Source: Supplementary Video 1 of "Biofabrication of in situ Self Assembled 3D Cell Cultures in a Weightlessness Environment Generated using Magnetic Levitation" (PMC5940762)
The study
The authors suspend cells in culture medium made paramagnetic with gadolinium (Gd)-based agents and place them in a capillary between two magnets with like poles facing, to simulate weightlessness. They compare five agents at 0 to 200 mM.

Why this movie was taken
It belongs to the short-term levitation tests. D1 ORL UVA bone marrow mesenchymal stem cells (10^5 cells/ml) are loaded into a square micro-capillary channel, sealed, and viewed from the side through 45° mirrors on an inverted microscope. No fluorescent label is described for these cells; the image is greyscale. Single panel. The agent and concentration in this file are not given. The methods describe imaging every 1 min for 10 min, which would fit the 11 frames, but no clock is printed. Scale bar 200 µm. Height is measured from the bottom surface of the channel; the frames do not label the channel walls or magnets.

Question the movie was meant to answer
How, if at all, do the position and vertical spread of the cells in the channel change over time, and do they reach a steady state?

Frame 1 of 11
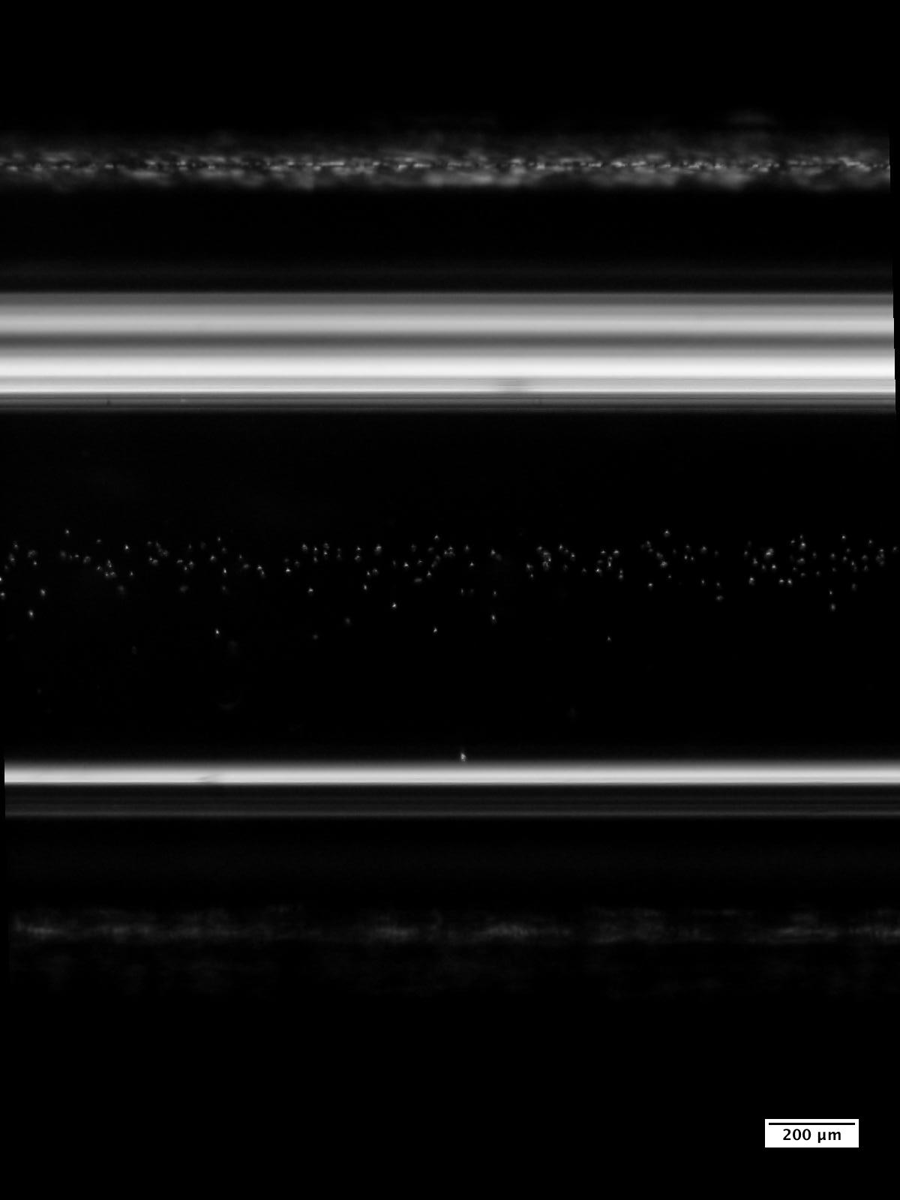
Suspended D1 mesenchymal stem cells are being pushed by a magnetic field toward the height where their effective weight is cancelled. The cells are diamagnetic and slightly denser than medium. The Gd agent makes the medium paramagnetic, so medium is drawn toward the strong field near each magnet and displaces cells toward the weak-field region between the like poles. Each cell should settle where this magnetic push balances gravity minus buoyancy; in other work with like-pole magnets a denser object sits lower, and more Gd raises the level and narrows the height range (PMC4550410). This positioning is passive physics, needing no motility, but it reads out single-cell density, which depends on water content, composition and membrane integrity. The movie tests whether the population is still moving toward that balance.

Sorting has evidently begun before this frame: rather than filling the channel, most cells form a loose layer roughly 150 µm deep, centred about 500 µm above the floor by the scale bar. Individual cells remain mostly separate. The layer trails off downward, with scattered cells beneath it and almost none above. These stragglers could be cells still rising or denser, perhaps damaged, cells; one frame cannot distinguish them. One bright particle hangs at the upper edge of the bright line that marks the floor, probably a dense cell or debris near the end of its fall.

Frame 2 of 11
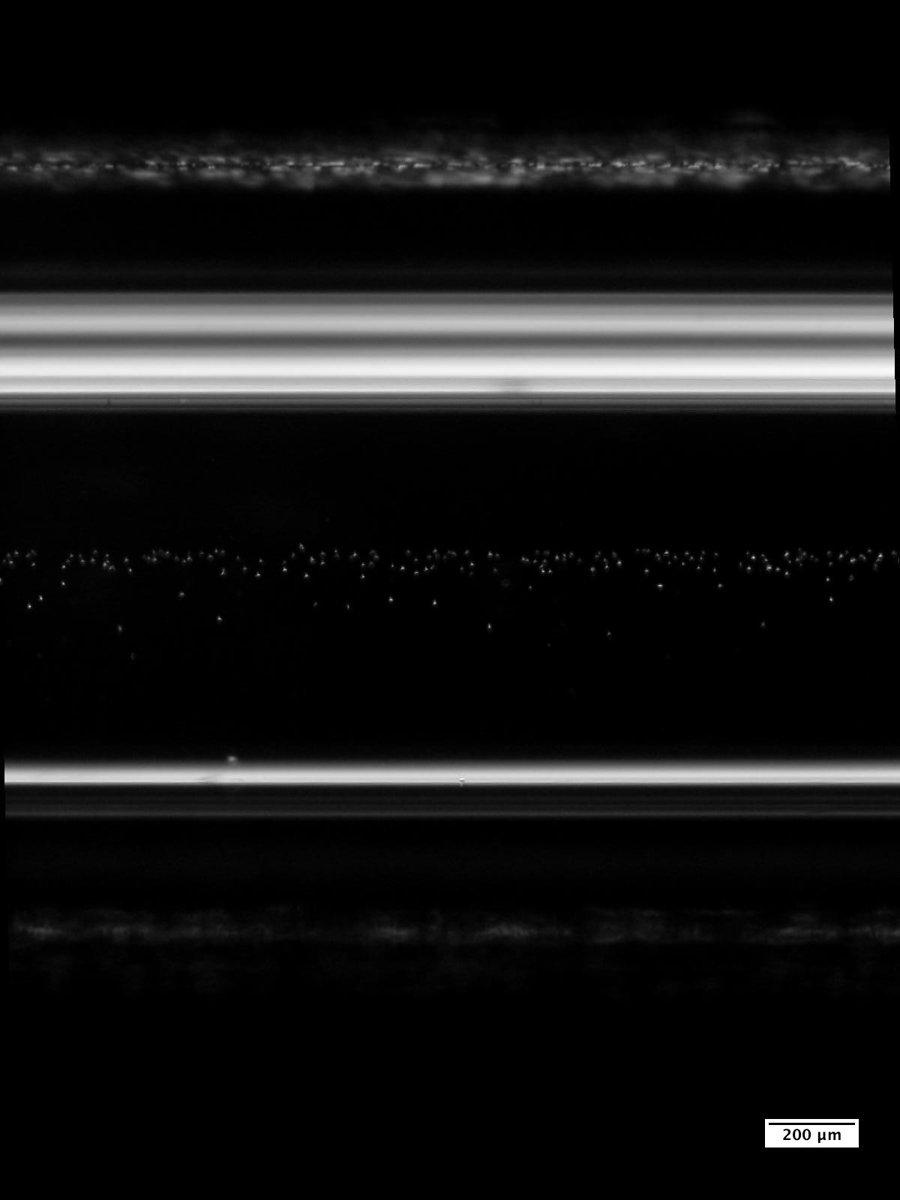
The cells are converging on a shared equilibrium height from both sides, as expected for a magnetic trap. The upper fringe has moved down by roughly 30 µm and many cells beneath have risen, compressing the main layer from about 150 to about 70 µm deep. Drag dominates at this scale, so each cell should drift rapidly when far from balance and slow as the net force fades. Active motility is an unlikely explanation for such coordinated vertical movement in suspended cells.

The stragglers now separate in both directions. Several rise by about 10–60 µm, so they were simply late to reach the layer. Others sink: two cells leaving the lower part of the layer drop about 50 and 25 µm, one beneath it about 20 µm, and a deeper one appears to have fallen about 90 µm. A further bright cell now hangs nearly 150 µm below the layer where no cell was near before, so it has probably dropped out of the layer's level. These cells were carried past the common height, which suggests denser set-points of their own.

The bright particle near the floor lies about 60–70 µm lower, apparently touching down, and another has appeared just above the floor. These are probably dense, possibly membrane-compromised cells or debris that the magnetic push cannot support, though viability is not shown.

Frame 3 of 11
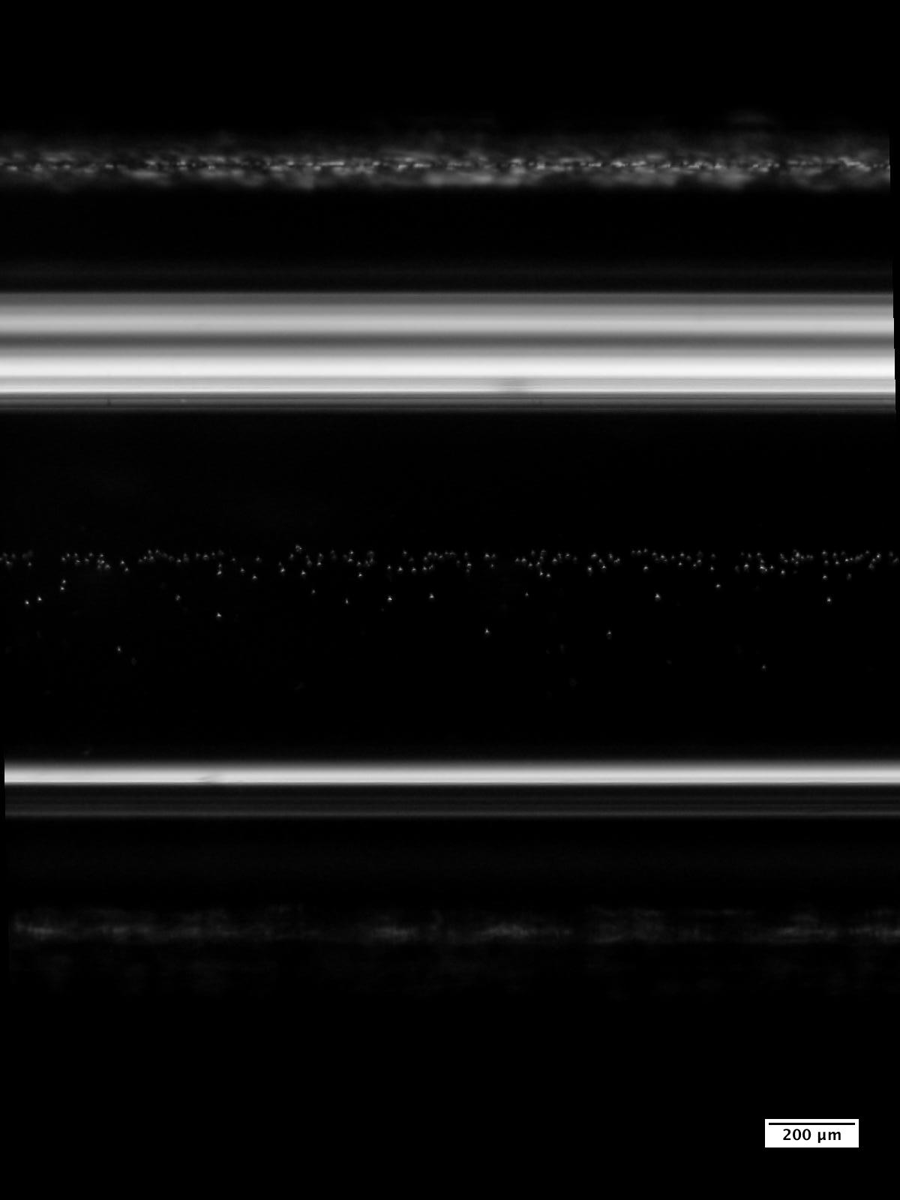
Most cells have now reached their balance height: the main layer stays at essentially the same level and tightens only slightly. The magnetic and gravitational forces on these cells are therefore nearly cancelled, and most of the focusing was over by the previous frame. A small shared sideways shift, about 8 µm, is probably residual fluid drift.

The sparse cells below keep diverging. A few rise another 10–30 µm, still catching up, and some barely move, consistent with denser set-points. Others sink: the lowest bright cell by about 100 µm, another by about 50 µm and several by 10–25 µm. Where a sinker can be followed from the start it is already slowing: one that fell about 50 µm now falls 25, and one that probably fell 90 now falls 50. That fits dense cells relaxing toward lower set-points. Leaking membranes are an alternative, since Gd entry would raise density and reduce magnetic contrast with the medium, but neither density change nor viability is shown.

Both floor particles are no longer visible; whether they settled out of sight or drifted away is unclear.

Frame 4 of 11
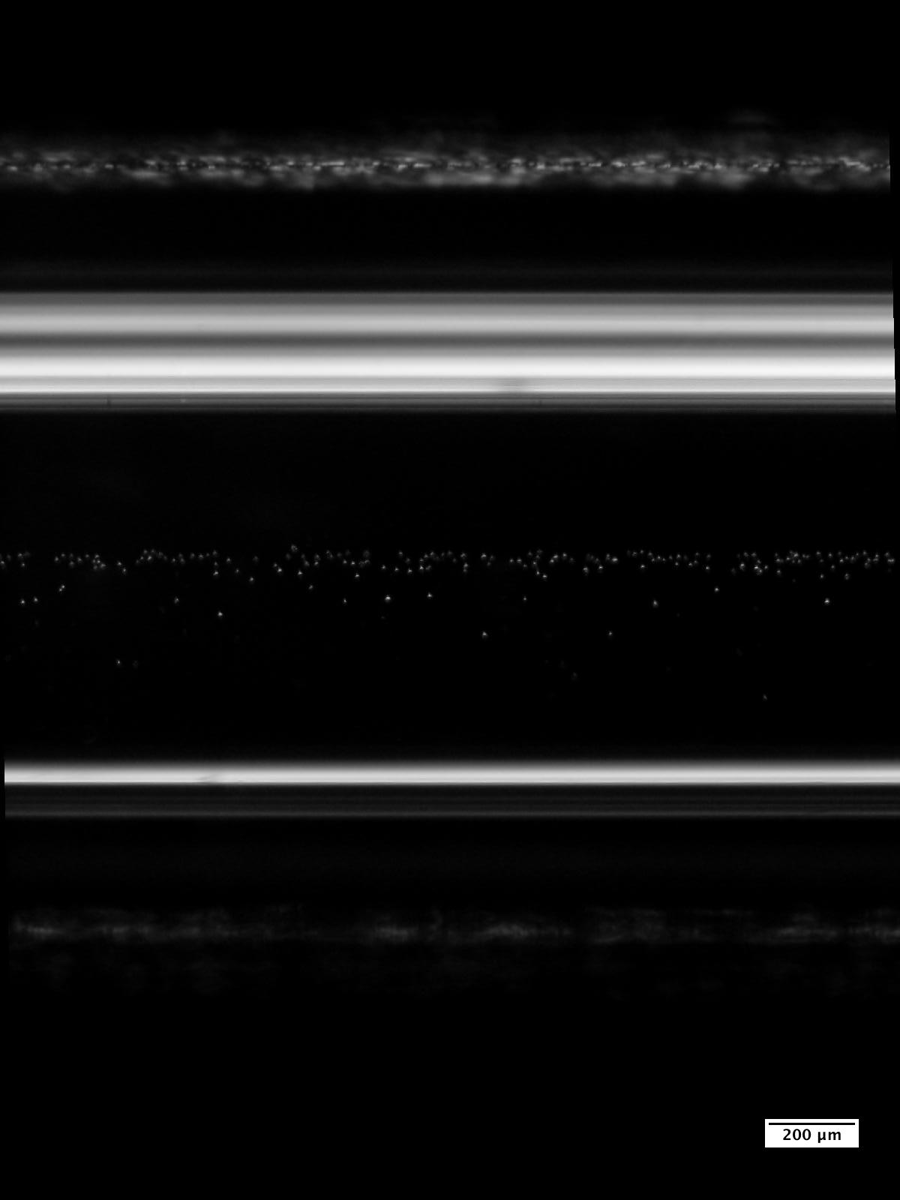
Most cells are now held at a stable balance: the main layer keeps its height and roughly its depth, so the remaining net force on it is close to zero. Its thickness is therefore probably set by real cell-to-cell differences in density more than by unfinished travel.

Below it, several stragglers move by 5 µm or less, which supports denser set-points over late arrival. The lowest bright cell sinks another 70 µm or so, and a second about 30 µm. These are the two fastest sinkers from before, then covering about 100 and 50 µm, so both are slowing. That fits dense cells nearing lower equilibria, where the upward magnetic push grows, although gradual Gd leakage is not excluded. Two cells just under the layer drop about 10 and 16 µm, and they too are slowing, one through steps of about 50, 25 and 16 µm, so they look like late arrivals at slightly lower set-points. One cell behaves differently: it rose nearly 30 µm at first, then held level, and now sinks about 10 µm, as if its own density or Gd exclusion had changed. Sideways drift persists and differs slightly between cells, so some residual fluid motion is likely.

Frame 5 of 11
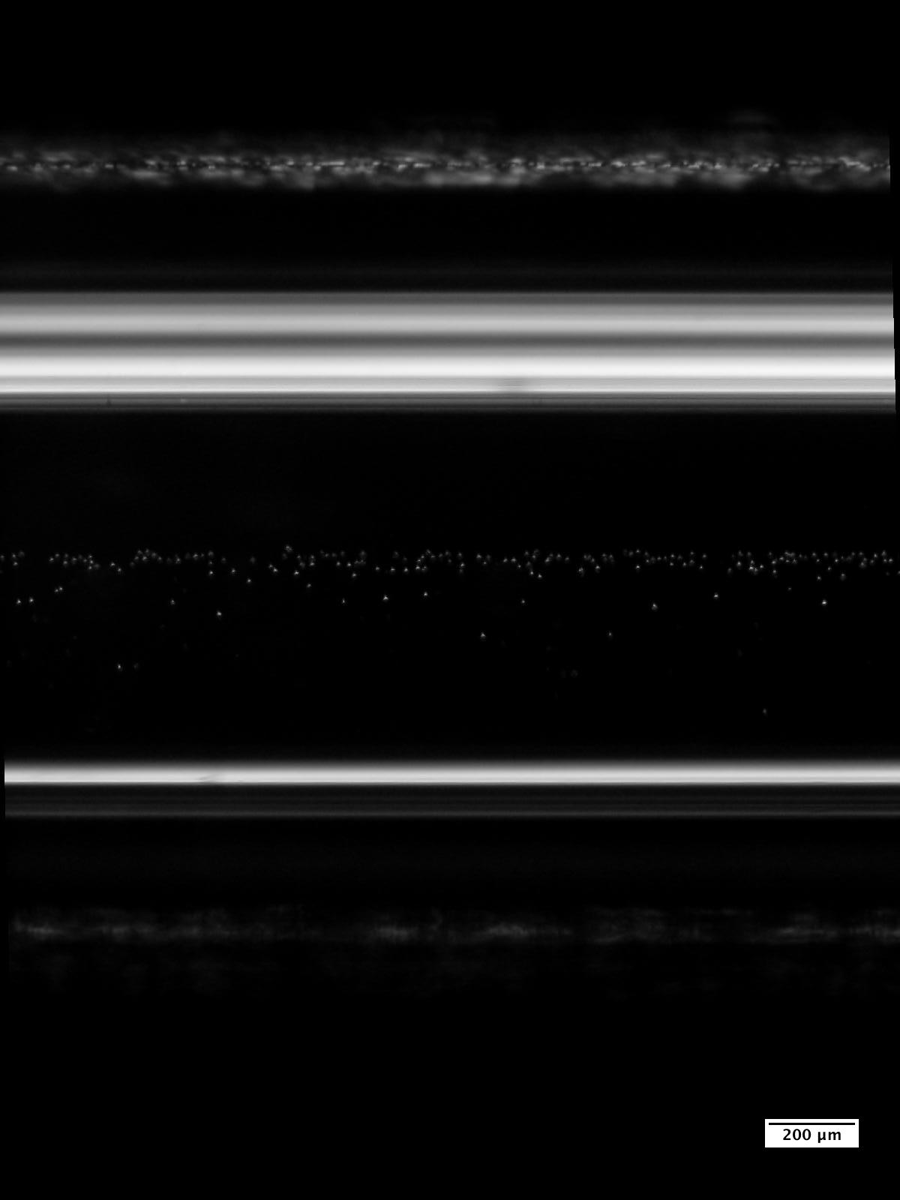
The main population remains at magnetic equilibrium: the layer's height and depth hardly change, so its residual spread again points to density differences between cells rather than unfinished travel.

The two fast sinkers keep decelerating. The lowest bright cell drops about 35 µm, after roughly 70, and the other about 12 µm, after roughly 30. This strengthens the view that dense cells are relaxing toward lower set-points, though neither has stopped. Several other stragglers stay within about 5 µm of their previous heights. Near the layer, however, at least two cells fall about 15–18 µm. A recent change in density or Gd exclusion could make a cell leave the band this way, but local flow remains possible and membrane integrity is not shown.

Many layer cells shift sideways together by about 10 µm, whereas most deeper cells hardly move sideways. That difference fits weak, height-dependent flow in the channel better than active cell movement.

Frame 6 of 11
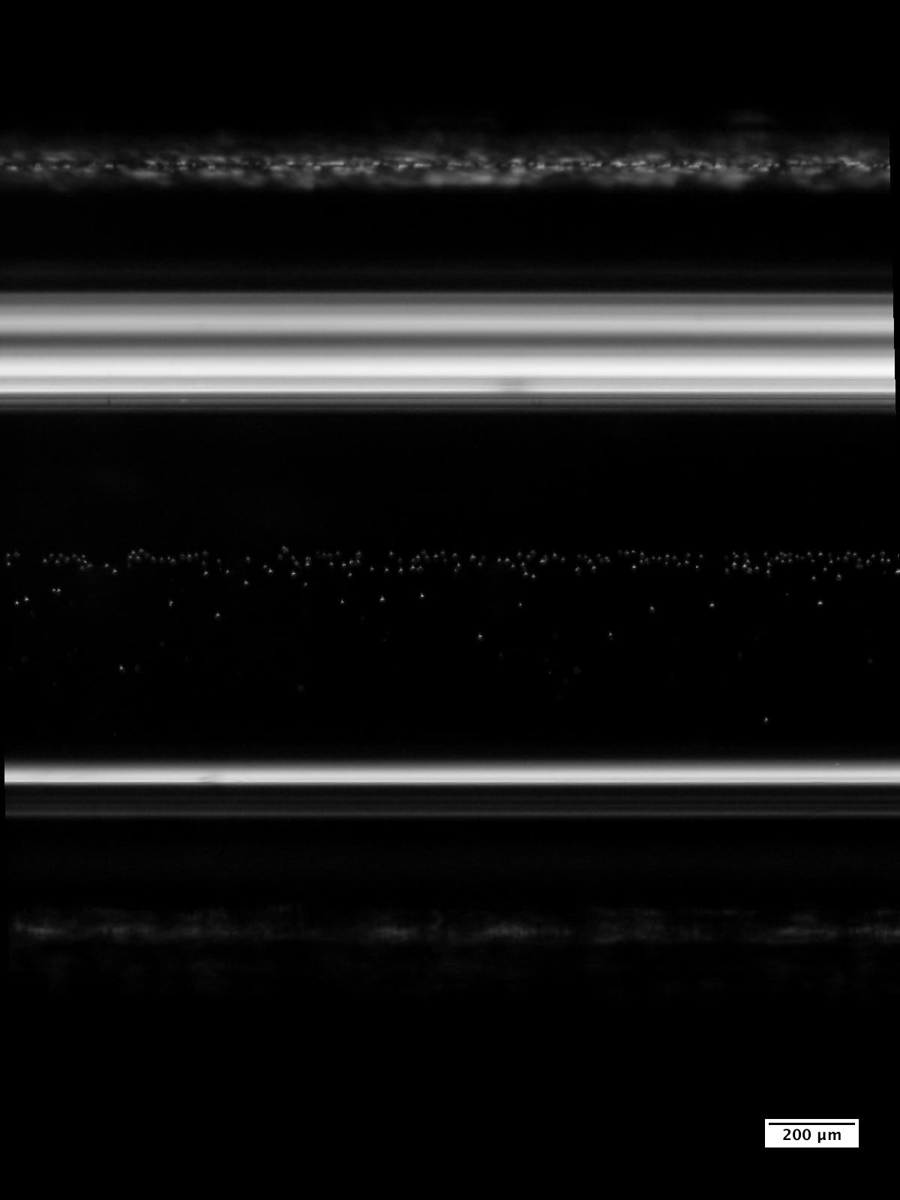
Most cells remain in magnetic balance: the main layer keeps its height and depth, so the population has reached a near-steady state while individual cells still adjust. The lowest bright cell sinks only about 20 µm, after 70 and then 35, and the second sinker falls about 3 µm, now almost stationary. This steady slowing fits overdamped relaxation toward dense-cell equilibria better than continuing loss of magnetic contrast through Gd leakage.

Most other bright stragglers move 5 µm or less, but one bright cell just below the layer drops about 20 µm. With its bright neighbours nearly still, flow alone is a poor explanation; its density or Gd exclusion may have changed, though neither is measured.

Layer cells drift sideways by roughly 12 µm, while the deepest cells shift about 5 µm the opposite way, as weak recirculation in a sealed channel could produce. A scatter of faint particles is becoming visible roughly halfway between floor and layer. Some fall about 10–16 µm while another, lying lower, rises about 10 µm, so they too seem to be seeking an equilibrium height, separate from that of the cells. They are probably small debris or cell fragments, though out-of-focus cells are possible.

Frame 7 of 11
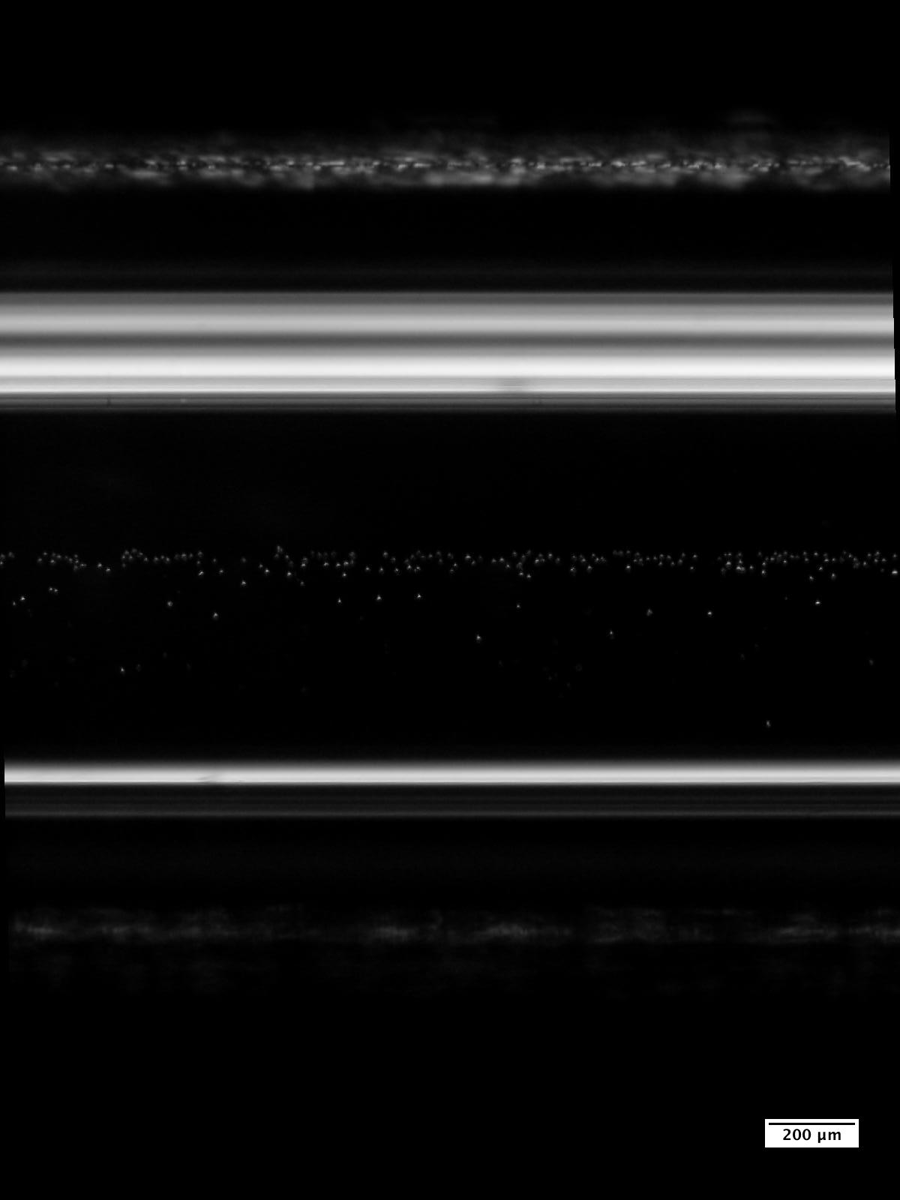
The trap still holds most cells in balance: the main layer keeps its height and depth, so its steady state persists. The lowest bright cell sinks only about 10 µm, extending its series of roughly 100, 70, 35, 20 and 10 µm. Each step since the 70 µm one is about half the last, which is what an overdamped particle does as magnetic push and gravity come into balance. The cell is still about 100 µm above the floor, too far for wall drag to explain the slowing, so a low, dense-cell equilibrium is the best reading.

Below the layer, most bright stragglers stay within 5 µm, but two cells fall about 10 and 18 µm. A third cell deeper down rises about 4 µm, so simple bulk downflow is unlikely. Their own set-points may be shifting through density gain or Gd entry, neither of which is measured.

The faint particles are less settled: several fall about 10–25 µm while others hold level. Smaller beads take longer to reach the same height in such a trap (PMC4550410), so late movement would fit small debris.

The layer drifts sideways about 12 µm, stragglers less and the lowest cell oppositely, again fitting weak recirculation.

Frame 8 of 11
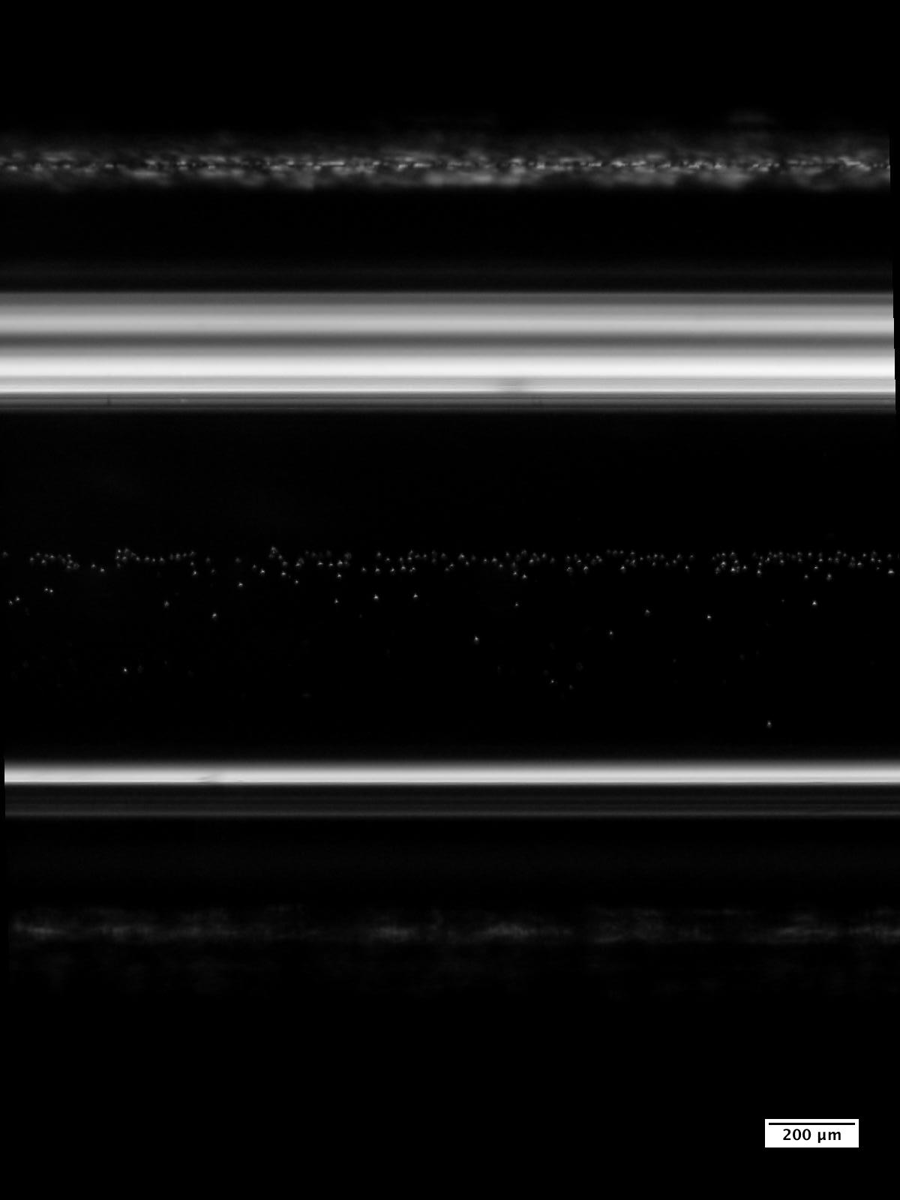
The trap now holds even the lowest bright cell: it sank about 10 µm in the last interval and now changes height by less than about 3 µm. It has stopped well above the floor, so its upward magnetic push now balances its excess weight. Continuing Gd leakage would have kept it sinking, so a stable, low set-point is better supported. The main layer also keeps its height and depth, so the bulk of the cells has a steady vertical distribution.

Most bright stragglers likewise stay within about 5 µm vertically, but one falls roughly 10 µm while a neighbour at similar height does not move. That cell's density or Gd exclusion may still be changing, though neither is measured. Several faint particles below are also still sinking, by about 10–18 µm.

Sideways, layer cells drift about 10–15 µm, mid-depth stragglers less, and a deep cell about 7 µm the opposite way, as slow recirculation would produce. Most cells are therefore fixed in height but still carried along the channel.

